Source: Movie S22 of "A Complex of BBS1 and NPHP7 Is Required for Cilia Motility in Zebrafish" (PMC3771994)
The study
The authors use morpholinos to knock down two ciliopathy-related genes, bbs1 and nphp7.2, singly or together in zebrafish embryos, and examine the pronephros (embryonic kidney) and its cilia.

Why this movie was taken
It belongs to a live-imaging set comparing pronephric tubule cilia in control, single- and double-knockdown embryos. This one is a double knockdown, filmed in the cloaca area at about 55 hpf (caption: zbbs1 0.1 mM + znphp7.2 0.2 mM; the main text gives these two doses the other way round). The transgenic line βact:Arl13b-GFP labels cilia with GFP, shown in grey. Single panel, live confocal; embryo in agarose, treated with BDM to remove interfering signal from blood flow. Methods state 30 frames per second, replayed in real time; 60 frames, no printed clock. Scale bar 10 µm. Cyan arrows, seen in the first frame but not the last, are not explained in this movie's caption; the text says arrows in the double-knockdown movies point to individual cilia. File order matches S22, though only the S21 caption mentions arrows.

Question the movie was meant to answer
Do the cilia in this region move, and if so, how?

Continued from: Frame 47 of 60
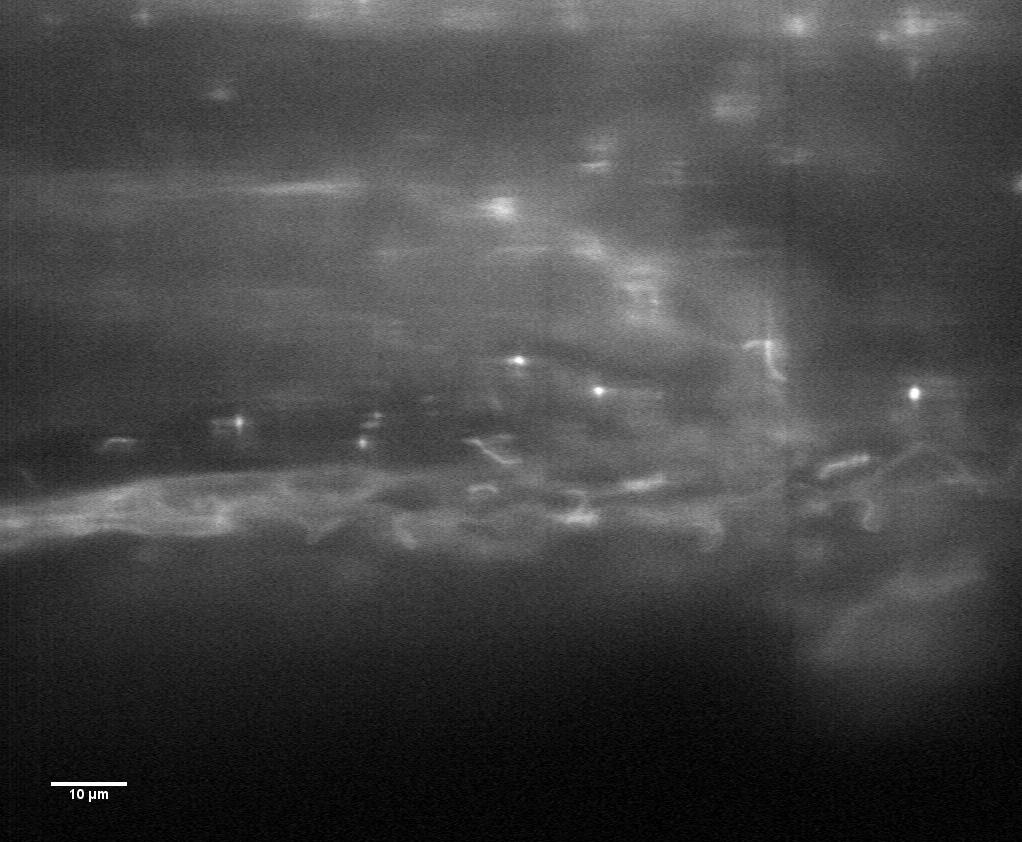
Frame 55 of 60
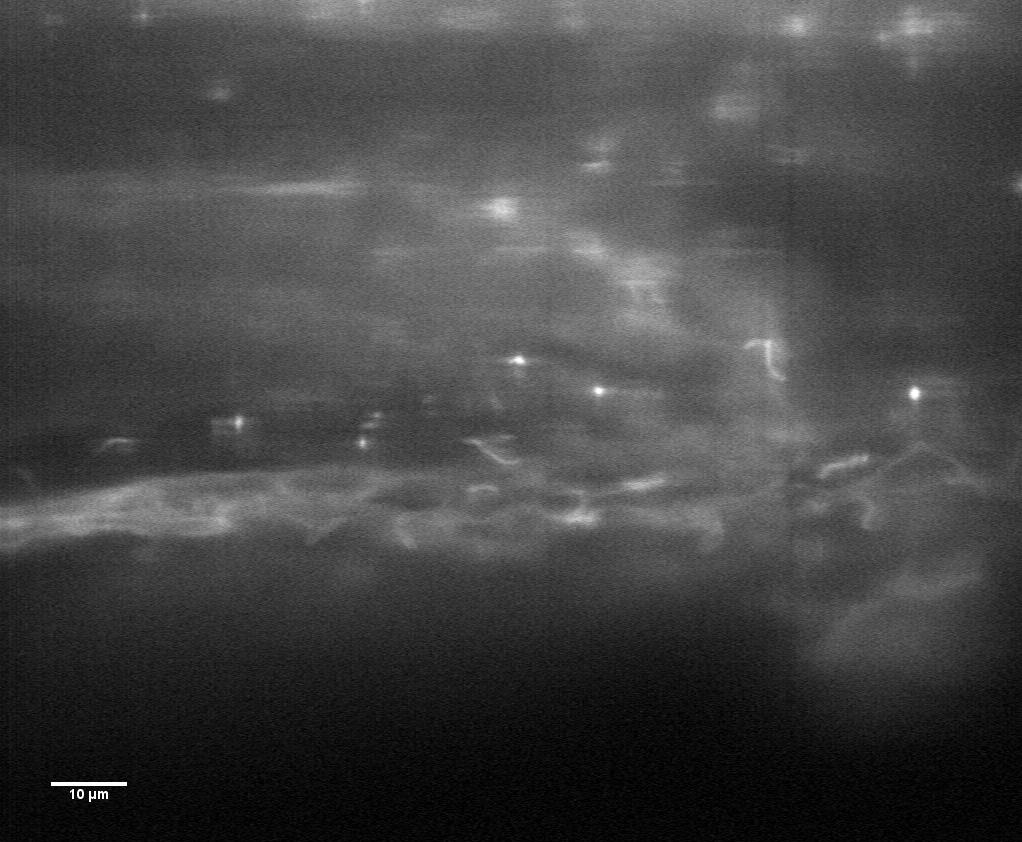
The arrowed cilium near the outlet makes no large bend over these eight intervals (about 267 ms), but it is not at rest throughout. Its short arm, straight limb and hooked end hold nearly the same form for only about the first 100 ms. The junction then brightens while the limb thins and curves, the limb bows to one side for a single frame, and the hooked form is back in the current frame. The compact Arl13b-GFP spot does not return to the middle of the limb.

This span would hold roughly five strokes at the approximately 20 Hz reported for normal pronephric cilia, so bending this small would move little fluid. Weak dynein activity that is not coordinated into a full wave would fit, but so would a passive shaft nudged by fluid. One embryo, filmed with BDM present, cannot assign the cause to losing bbs1 and nphp7.2.

The upstream patch is the livelier site here. Within the first 133 ms, its bar flips dorsally by roughly 0.5 to 0.8 µm, drops back, flips again and drops back, one frame each, while rods hold still. A cilium there is therefore probably moving at least as fast as this frame rate can follow, although its shaft is not resolved.

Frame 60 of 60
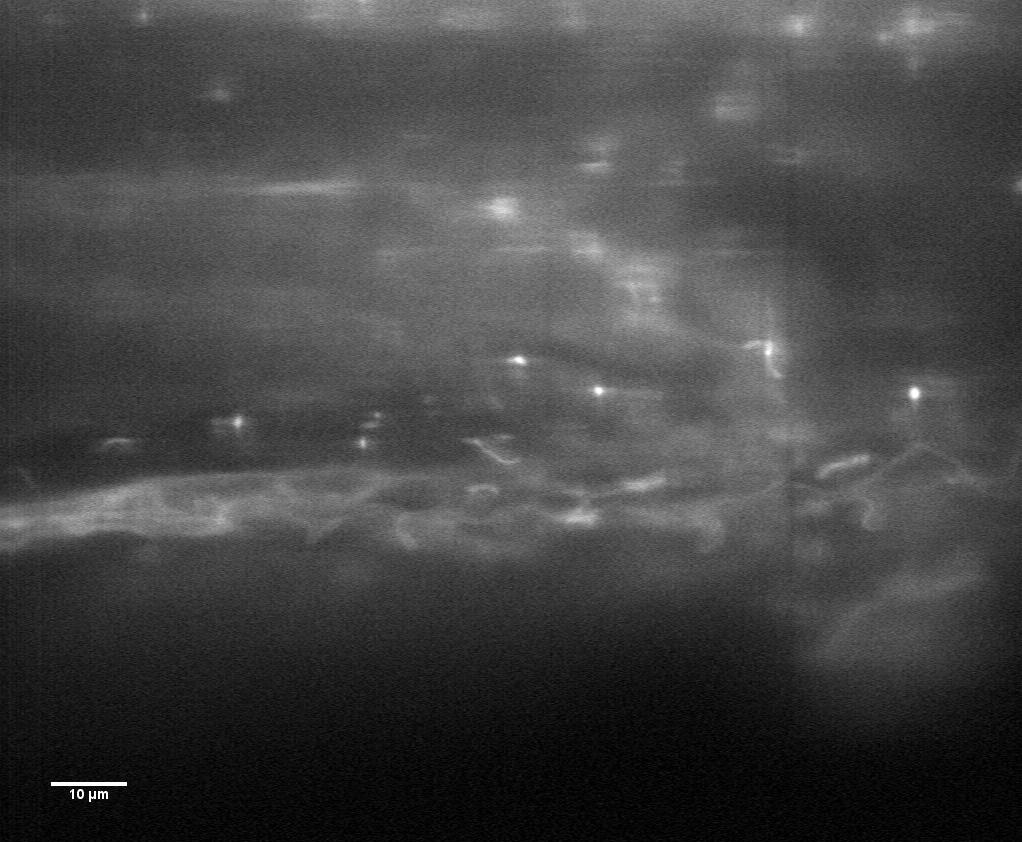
The arrowed cilium near the outlet starts another bout of larger bends, so its quieter spell was not a permanent loss of motility. It keeps its straight, hooked limb for about the first 33 ms. Then the limb shortens and curves while a compact Arl13b-GFP spot appears just below the junction and lasts at least 33 ms. The spot weakens as the limb lengthens again, then strengthens in the last 33 ms, while neighbouring rods hold still.

Over the whole movie, this cilium bends reversibly around a fixed position. Its larger bends come in irregular bouts, separated by spells of up to about 0.4 s in which only smaller changes occur; its shape stays truly constant for little more than 100 ms at a time. Dynein is probably still working but unevenly, although fluid nudging a passive shaft is not excluded, and within a bout beating may be faster than 30 frames per second can resolve.

The upstream patch, which flipped its bar several times earlier in the movie, is nearly still in this last stretch, so activity there also seems to come and go. Neither fluid flow nor the knockdown's causal role can be judged from this movie alone.

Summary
The pronephric tubule carries filtrate to the cloaca, and in normal embryos motile cilia in its lumen help drive it. Their axonemal dyneins bend the shaft, while Arl13b-GFP in the ciliary membrane reports its shape. In this double knockdown, one arrowed cilium near the outlet, about 8 µm long, bends reversibly around a fixed position over about 2 s. Its larger bends each bring a compact spot of Arl13b-GFP on the limb or at its junction and draw the visible tip back by about half a micrometre. They appear at the start, at 0.23–0.40 s, around 0.70–0.77 s and 0.87–0.93 s, at 1.20, 1.27 and 1.40 s, and from 1.87 s to the end. Between them only smaller changes occur, and the shape stays constant for little more than 100 ms at a time. The spot is probably shaft tilted along the viewing axis, since it shifts too fast for transport. At the second arrowed site, upstream, a faint bar repeatedly jumps about 0.5 to 0.8 µm dorsally for single frames and returns, most clearly near 0.23, 0.67, 1.30 and 1.57–1.63 s. Rods and dots near the ventral edge stay in place, so embryo drift does not explain either motion.

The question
The movie answers this largely. The cilium near the outlet moves: its straight, hooked limb (frames 7 and 47) alternates with a shorter, curved limb bearing a compact spot (frames 9–13, 23, 37 and 57–60). The upstream site moves too (frames 8, 21, 48 and 50), although no shaft or stroke can be traced there. The motion is small, reversible and uneven. In two control cloaca movies of the same study, tubule cilia change shape widely at every interval, and the area of strong frame-to-frame change is about seven to eight times larger; in a low-dose bbs1 single knockdown it is larger still. The control-morphant cilia repeat about every two and a half frames, which fits a beat near 18–19 Hz seen at 30 frames per second, or a slower one near 11–12 Hz. The motion here is thus clearly weaker than in those embryos, though differences in focus and brightness add to the contrast. Residual, uneven dynein activity is the likeliest cause, and fluid nudging a passive shaft is not excluded. One embryo per condition cannot prove a knockdown effect, and the frame rate cannot give a true beat frequency.

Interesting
1. The compact spot shifts along the limb: toward the short arm at about 17 µm/s in frames 8–11, but away from it in frames 27–29. Bends may start in either direction without settling into one propagating wave. Confidence is high that the shape changes, low for the direction, because a beat near the frame rate could create apparent slow travel. Imaging at 200 frames per second or more, then repeating after blocking dynein, would separate active bending from passive motion and aliasing.

2. The short arm stays nearly fixed while the lower limb changes most. This could be one kinked cilium with a stiff segment, or a motile cilium crossing a still one. Confidence is low. Fast volumetric imaging with a basal-body marker would count bases, and electron microscopy would show any axonemal defect.

3. Short rods and dots near the ventral edge keep their form throughout, as similar rods outside the tubule do in the control-morphant movie. They are probably non-motile cilia of neighbouring tissues, which would mean cilia still assemble there and take in Arl13b in this embryo. Confidence is high that they are still, low on identity. Acetylated tubulin and tissue-marker staining, compared with controls, would test this.

